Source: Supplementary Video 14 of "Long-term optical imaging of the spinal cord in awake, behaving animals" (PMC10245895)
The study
The authors implant a chamber and clear window over the mouse lumbar spinal cord, with fluoropolymer membranes against scar regrowth and software to correct motion, so that cells in the cord can be imaged repeatedly in awake mice.

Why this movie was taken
It records spinal cord projection neurons, which send signals to the brain, together with behaviour during noxious thermal and mechanical stimuli. The mouse (Phox2a-Cre; Ai162) expresses the calcium sensor GCaMP6s in these neurons. It is clamped by its implant over a running wheel with a gridded floor. Top left: one-photon GCaMP6s fluorescence, then the same field as relative change (ΔF/F). Top right: left, right, right face and bottom camera views; coloured squares are body parts tracked by DeepLabCut. Bottom: scrolling traces of locomotion (white, wheel encoder), face motion (cyan) and stimulus (red); the vertical line appears to mark the current time. No clock or scale bar is printed; which stimulus is given when is not labelled in the frames seen.

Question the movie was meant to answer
How does projection neuron activity on each side of the cord relate to the stimuli and to the animal's movements?

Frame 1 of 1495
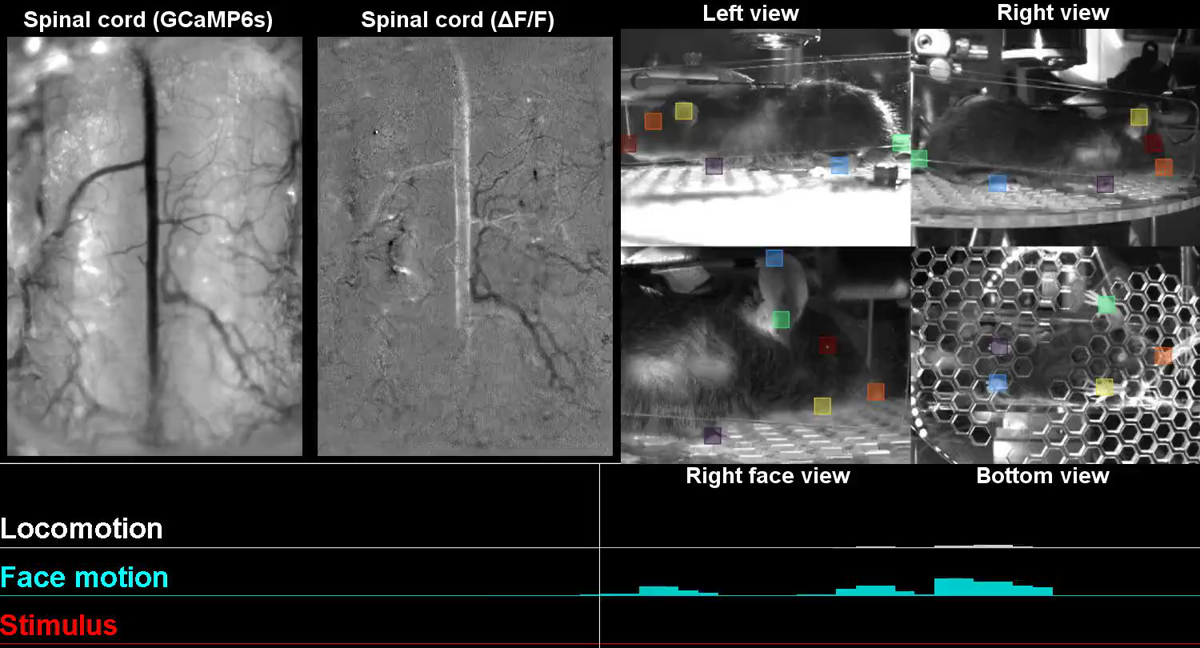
The lumbar spinal cord of this awake mouse is at rest, and its projection neurons show no clear response. These neurons are the cord's output to the brain. Nociceptors in the skin and muscle excite dorsal horn circuits on their own side, and projection neurons pass the result on, mostly through axons that cross the midline and ascend in the anterolateral tract. Phox2a marks a developmental lineage of these cells. When they fire, calcium enters and GCaMP6s brightens, with a decay slow enough to outlast the spikes. A noxious stimulus should therefore drive mainly the stimulated side, although movement, arousal and descending control could also change activity on both sides.

The large dorsal vein marks the midline, and it and its branches look dark because blood absorbs light. Small bright points on both sides may be labelled cell bodies or processes, but one-photon light blurs depth. ΔF/F is nearly flat over the tissue. Its main structure follows vessels, the midline vein above baseline and some branches below, so it probably reflects blood flow or residual motion rather than spiking. The mouse stands on the wheel with locomotion and stimulus traces flat and face motion near zero at the time line; small facial bouts, with barely any locomotion, lie just ahead, before any displayed stimulus.

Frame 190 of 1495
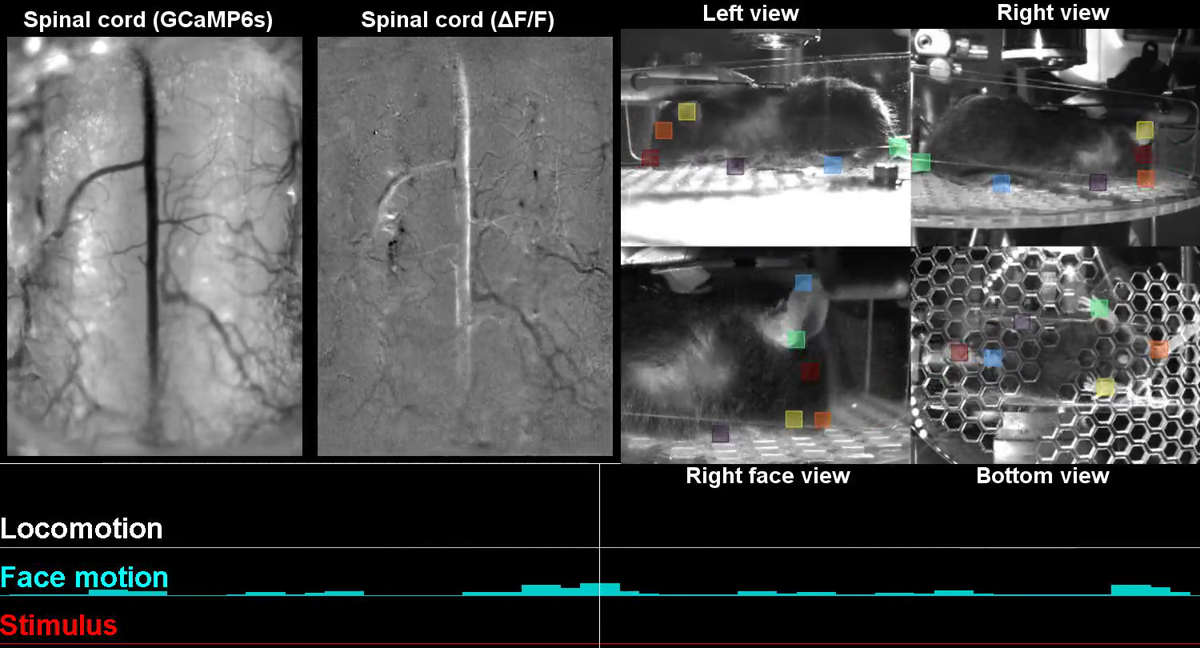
Most projection neurons stay quiet while the mouse makes small movements of its own, but one compact group beside the large curved vein changes its resting calcium. As the animal settles, this group drifts below baseline and stays there through a still spell. It then jumps above baseline in one step, around frame 79, just as a weak facial bout begins, and decays back over the following frames. Raw GCaMP6s falls and rises with it, with almost no displacement, so these cells probably fire tonically and are switched by small changes in posture, contact or arousal.

Neither dorsal horn develops a row or a broad glow, even though several facial bouts pass, one with a trace of wheel movement, and the head bobs and is lowered toward the grid. Minor self-generated movement therefore does not recruit the population, only this group. The stimulus trace is flat, so this is a useful pre-stimulus baseline.

The other fluctuations follow the vessels: the midline vein stays above baseline and side branches brighten and fade. A calcium rise would fill neural tissue rather than trace vessel walls, so changing blood volume or slight cord movement is more likely there.

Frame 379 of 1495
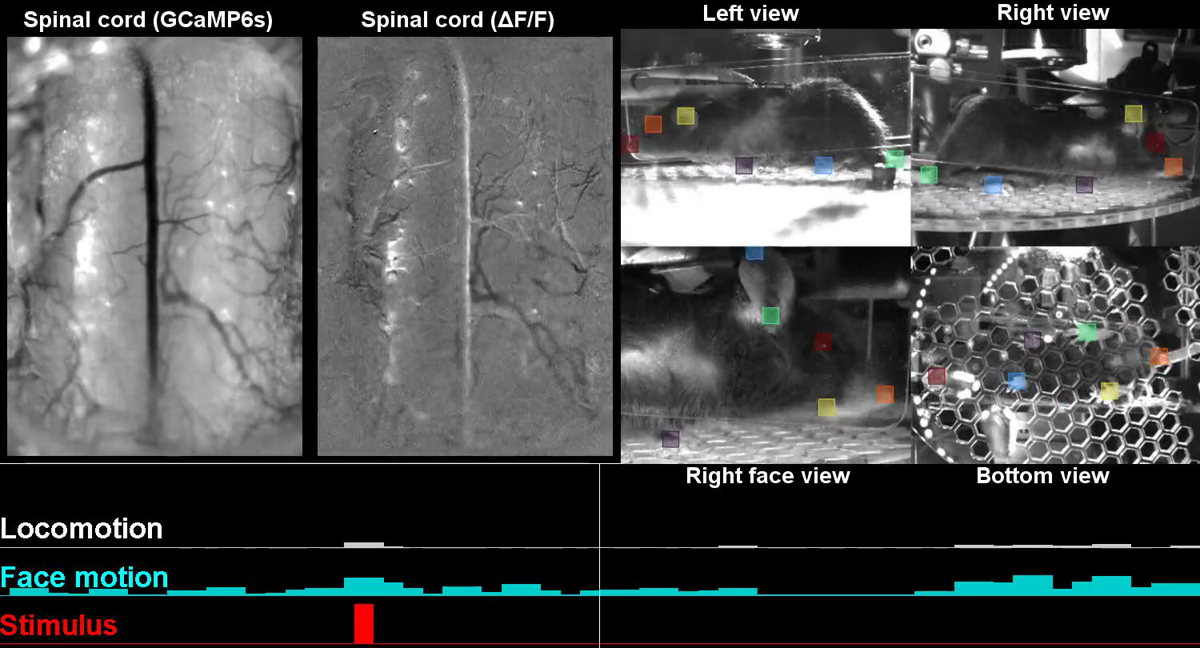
The first two stimuli recruit opposite dorsal horns in turn. The first pulse is marked by a bar over the bushy-veined side, and there a broad glow toward one end of the cord and a long row of discrete points light up in both raw GCaMP6s and ΔF/F. The other side rises only about a quarter as much. This fits nociceptors exciting local circuits on their own side. The glow fades within several frames while single points outlast it, so dense dendrites or out-of-focus cells probably recover faster than some somata. Locomotion and face motion rise only slightly with the pulse.

Before any second pulse, the row beside the large curved vein brightens abruptly around frame 346, during a small movement. Self-generated input or an unlogged contact could drive it. Minor movement can therefore sometimes engage a whole row, which weakens my first view.

The second pulse is marked over this curved-vein side, and the row there strengthens and gains a glow reaching toward the same end of the cord, while the bushy-veined side hardly changes. The earlier episode had largely decayed, so most of this response belongs to the pulse. Bright points still persist in that row at the end.

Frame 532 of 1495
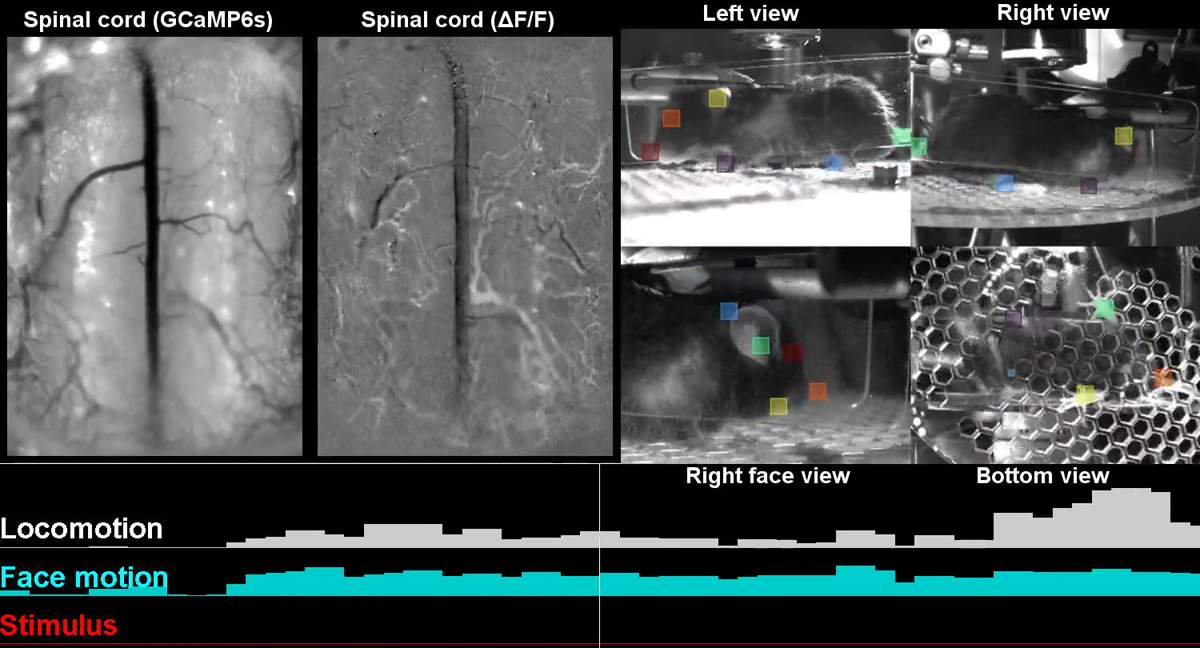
The projection neurons alternate sides again with two more stimuli, with unlogged activity in between. The row beside the large curved vein first strengthens on its own, around frame 403, during a small movement and as a bright surface sweeps under the paws, so contact is possible. The third pulse is marked over the bushy-veined side, and that side develops a row and glow; it starts just before the pulse, with a movement bout or early contact. A small patch on that side flares later during another bout.

The fourth pulse is marked over the curved-vein side. That row and a wide glow become brilliant in raw GCaMP6s and ΔF/F, the strongest response so far, and lose half their strength within about three frames. The opposite side does not respond, and wheel movement is slight, so this is clear ipsilateral drive.

As stepping then begins, the curved-vein row brightens again, more weakly, while the hindlimb of that side stretches backward; loading, contact or proprioceptive input could explain this. It fades while stepping continues, so steady stepping does not sustain it. Vessels dominate next: the midline vein darkens and many branches brighten, probably through altered blood volume and cord movement.

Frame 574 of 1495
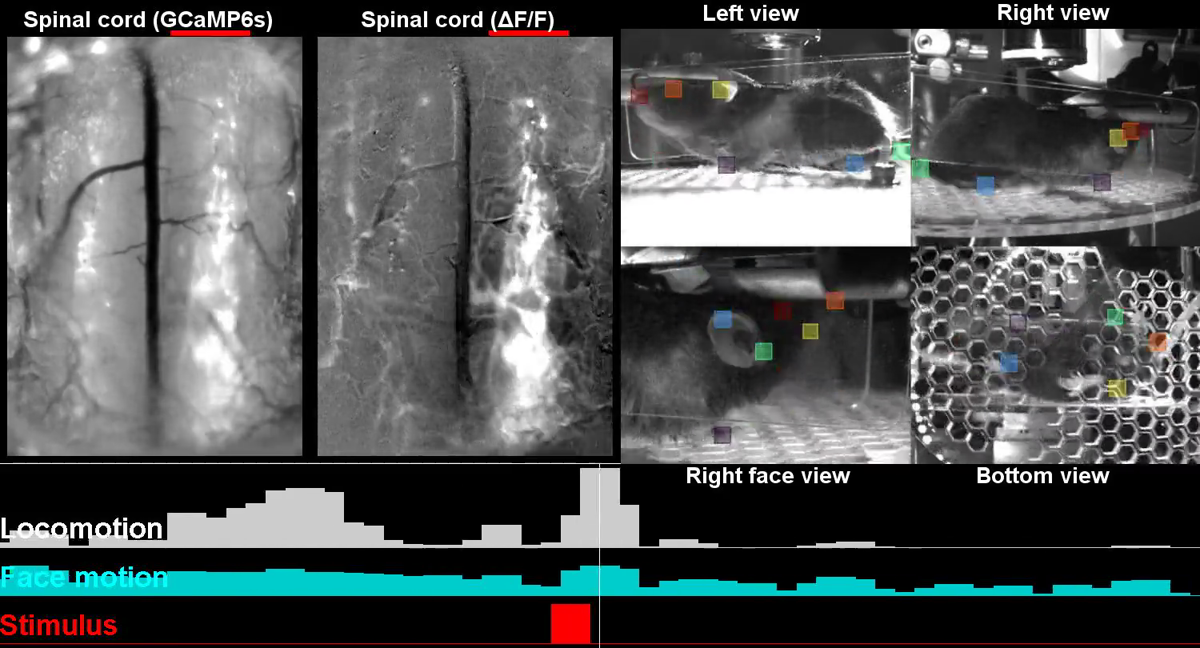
The projection neurons now respond strongly and on one side to the fifth logged stimulus. Just after the pulse, a row of points and a broad glow fill the dorsal horn on the bushy-veined side, strongest toward one end of the field, while the other side shows little change. The bar again lies over the responding half, as it has for each pulse so far, so it very probably marks the stimulated side. The glow probably combines dendrites and out-of-focus somata.

Locomotion begins during the pulse and peaks near its end, with the head raised, suggesting an escape or startle reaction. Movement alone explains the response poorly, because the preceding strong run left this side showing mainly vessels: the large branch there almost lost its dark contrast, probably as it was emptied or compressed.

The curved-vein row behaves differently. Some of its points brighten near the peak of that run, and a tissue patch brightens more as the run subsides, before the pulse, then largely fades. Both appear in raw fluorescence, so neural activity is plausible, perhaps from limb movement or unlogged contact, though displacement may contribute. Stepping is therefore a poor drive for the bushy-veined side but not reliably so for this one.

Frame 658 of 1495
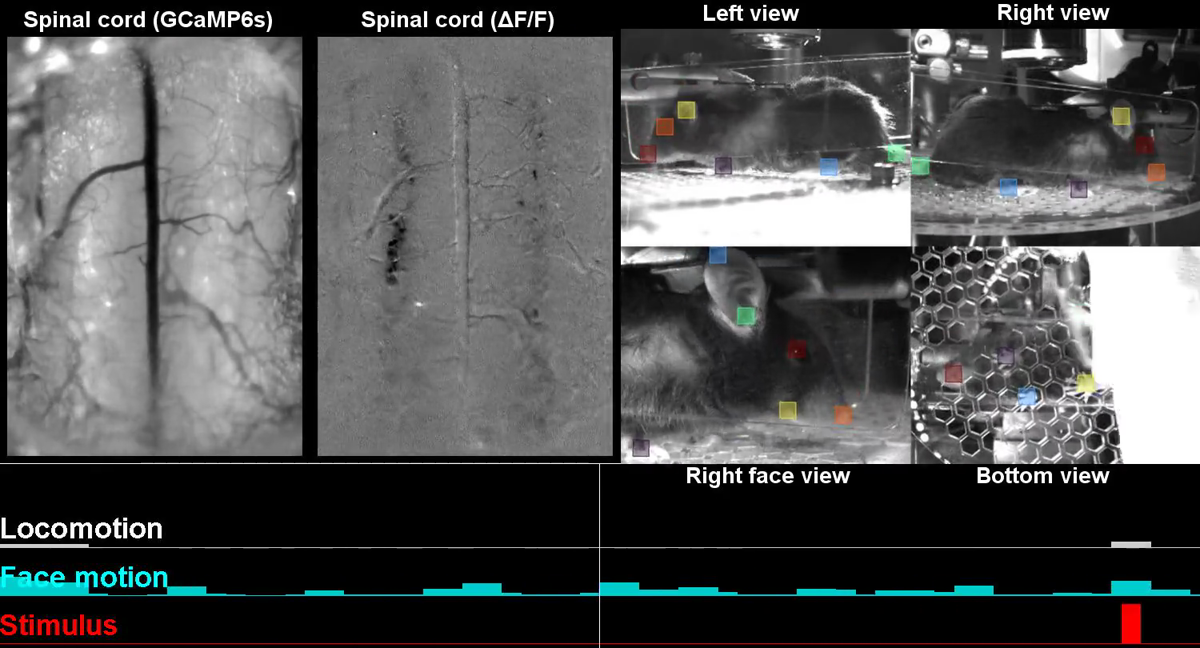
The projection neurons recover from one strong one-sided response and then give another on the opposite side. The row and glow on the bushy-veined side fade well before the sixth pulse. That pulse is marked over the curved-vein side, and the row there, with a broad glow along much of the imaged cord, becomes as bright as the fifth response. The other side barely changes, and locomotion is slight. The bar and the active side have now agreed for every pulse, so ipsilateral sensory drive is the best reading, and response size does not follow wheel movement.

The calcium then collapses below where it began. As the glow shrinks, a compact group in the middle of this row darkens and stays dark. Its raw GCaMP6s drops by a few percent without a matching cord shift or blur, so these cells had probably been firing tonically and fell silent after the burst, through local inhibition or intrinsic after-effects.

A small glow and a few points appear on the bushy-veined side as movement ends, too late to be the direct answer to the pulse. A bright surface later sweeps beneath the hindquarters, and neither side responds, so its presence alone is not a stimulus.

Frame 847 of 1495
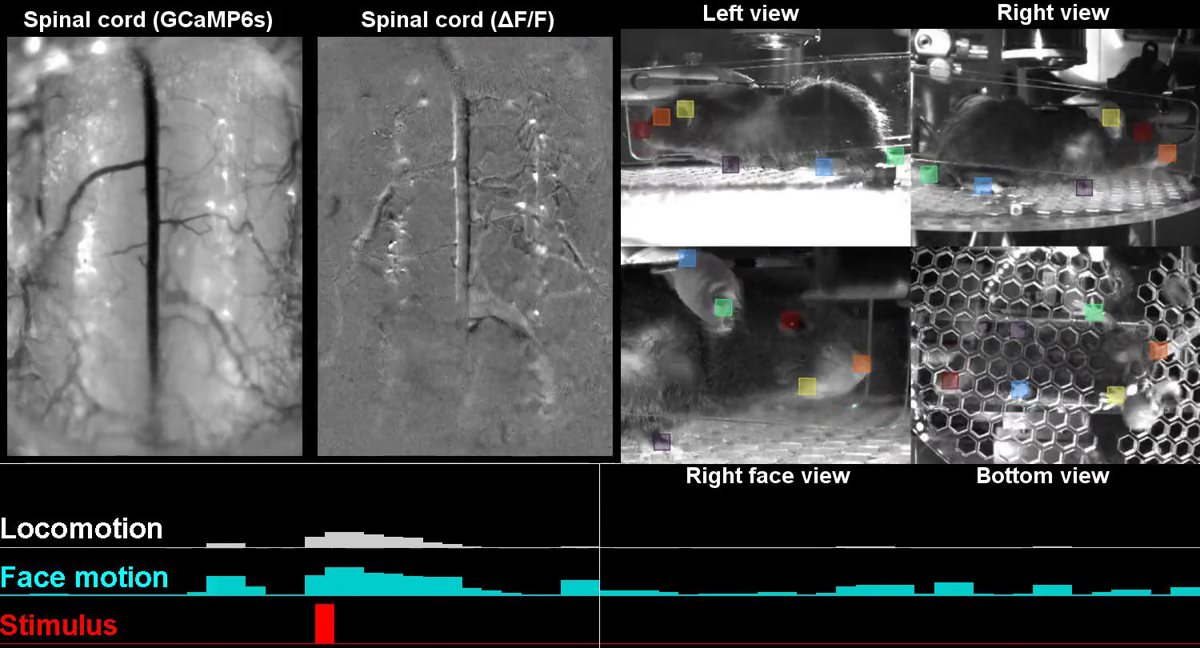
The projection neurons keep following the marked side, with weaker recruitment of the other. The seventh pulse, over the bushy-veined side, first lights a glow toward one end there, then a long row. The silenced group beside the curved vein switches back on a moment later, so input to one side can restart cells on the other, through crossed circuits or through movement. The eighth pulse, over the curved-vein side, drives that row most strongly, with only scattered points opposite.

The ninth stimulus is much longer and is marked over both halves. Nothing changes at its onset; a modest row then builds beside the curved vein and points follow on the bushy-veined side, around a small movement bout. Slow accumulation of heat or pressure could do this, and so could the movement itself.

The tenth, brief pulse, over the bushy-veined side, brings the largest movement here and a vivid row and glow on that side. The curved-vein row had begun to brighten just before it, as the limbs moved. Points on both sides outlast the run, through lingering calcium or renewed firing, while the vessel outlines suggest some displacement.

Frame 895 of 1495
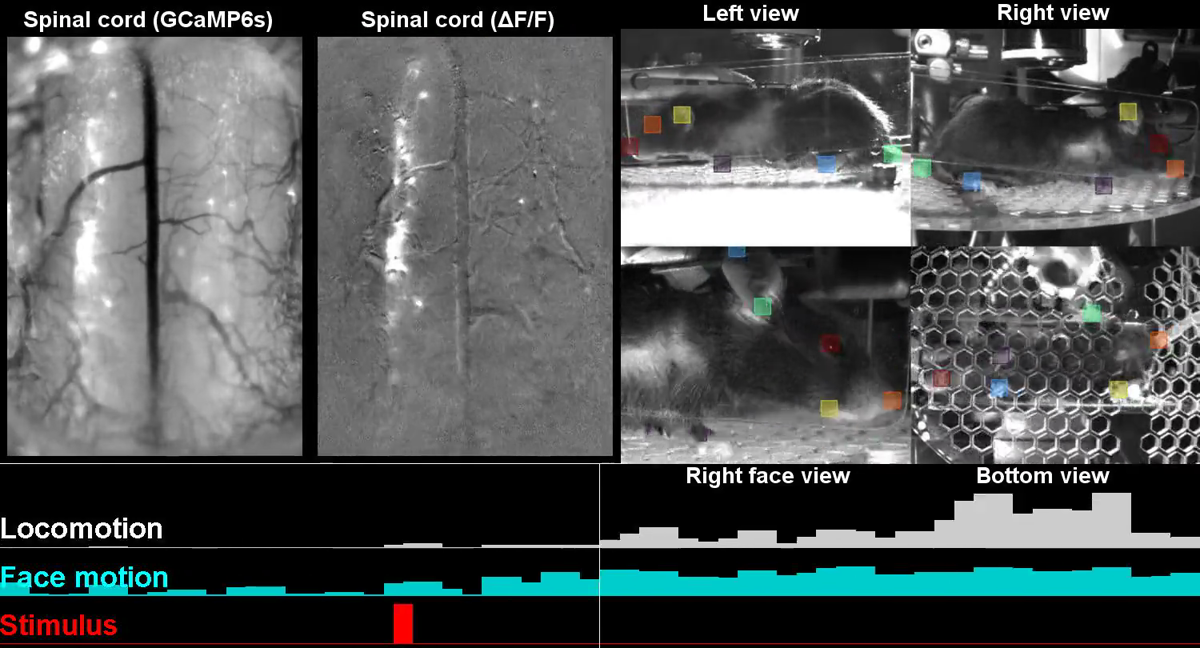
The projection neurons switch sides with the stimulus once more. Activity left from the tenth pulse first subsides: both rows fade while the mouse stays nearly still, leaving sparse points on the bushy-veined side. A bright surface sweeps beneath the animal during this time and evokes nothing.

At the eleventh pulse the bar sits over the curved-vein half, and a bright object appears beneath the corresponding flank, so the stimulus has probably moved to that hindlimb. The row on that side, with a broad glow, brightens along much of the imaged cord in both raw GCaMP6s and ΔF/F, while the bushy-veined side hardly changes. This strengthens the ipsilateral reading.

Locomotion is only slight during the pulse, so running cannot explain this response. The glow shrinks quickly but the row stays bright about three times longer than after most earlier pulses. Its calcium does not simply decay but holds, so firing probably continued, perhaps because the object or a residue stayed against the limb, as face motion grows.

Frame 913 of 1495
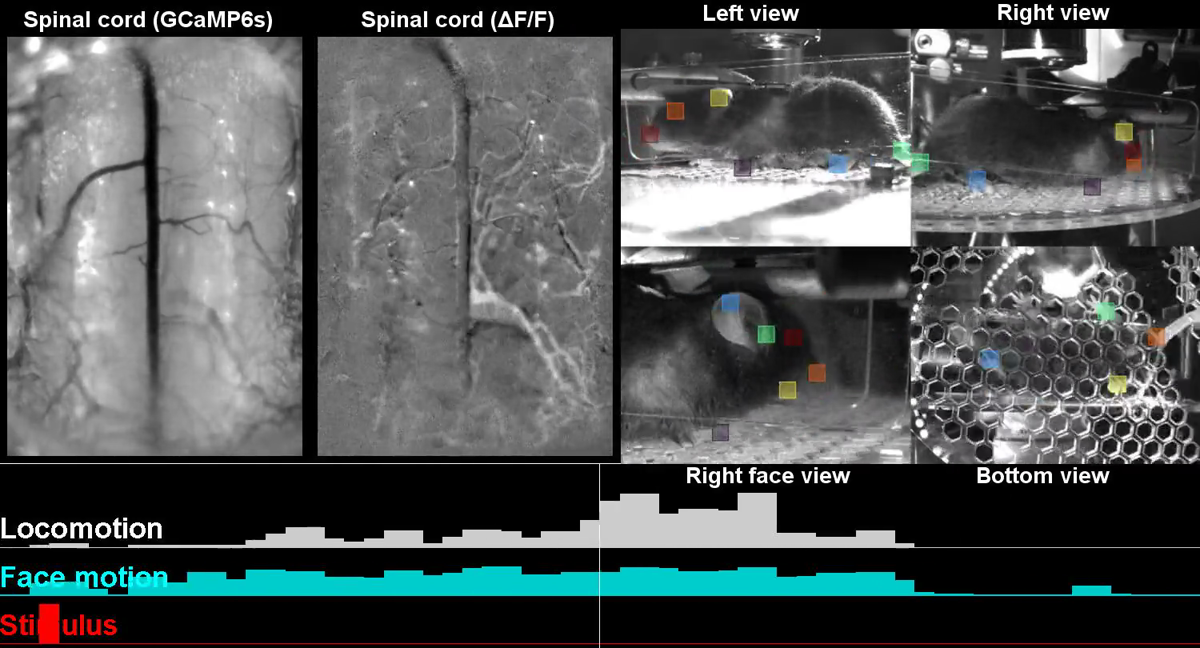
The projection neurons beside the curved vein wind down from the eleventh stimulus just as the mouse's movement builds. Their row and glow shrink quickly to scattered points in ΔF/F, and raw GCaMP6s dims too, so their calcium is falling, probably because firing has slowed and the sensor is decaying. On the bushy-veined side a row of discrete points brightens modestly as stepping begins, without a broad glow, so the change in movement probably engages a few cells there.

Locomotion and face motion meanwhile rise and the mouse steps, turns its head and reaches stronger running. The strongest running here comes with less activity beside the curved vein than before, so movement does not simply sustain this row. The movement may be a delayed reaction to the stimulus or self-generated.

Vessels now dominate: a large branch on the bushy-veined side brightens as it loses about half its dark contrast, probably because running or cord pressure partly empties it. The midline vein bends at one end, so displacement contributes.

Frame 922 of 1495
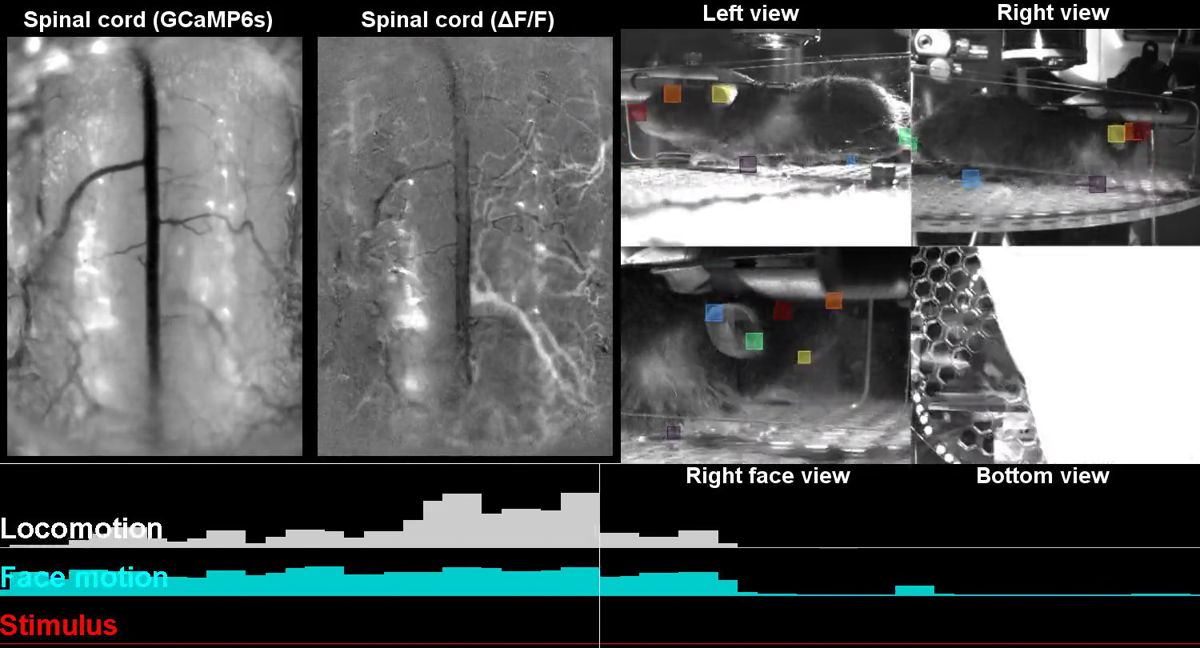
The projection neurons beside the large curved vein become active again, this time during strong running and with no new pulse logged. Their calcium stays low as the run builds. A row of points then brightens, and a broader glow extends toward one end of the cord, in both raw GCaMP6s and ΔF/F. The midline vein bends and straightens as the head dips and rises, yet the row is bright in both positions, so displacement alone is a poor explanation.

This is new calcium entry, not leftover signal from the eleventh pulse. It begins as the hindlimb of that side, the one just stimulated, stretches far backward, much as it did when this row brightened at the start of an earlier run. Limb extension, loading or a sensitised paw meeting the grid could therefore provide one-sided input, or the limb could be reacting to pain already felt. The bushy-veined side shows mainly vessels and a few points, so general arousal would not easily explain the asymmetry. A bright surface then blocks most of the paw view. It becomes prominent only after the row has started to brighten, and some earlier sweeps evoked nothing, but unlogged contact remains possible.

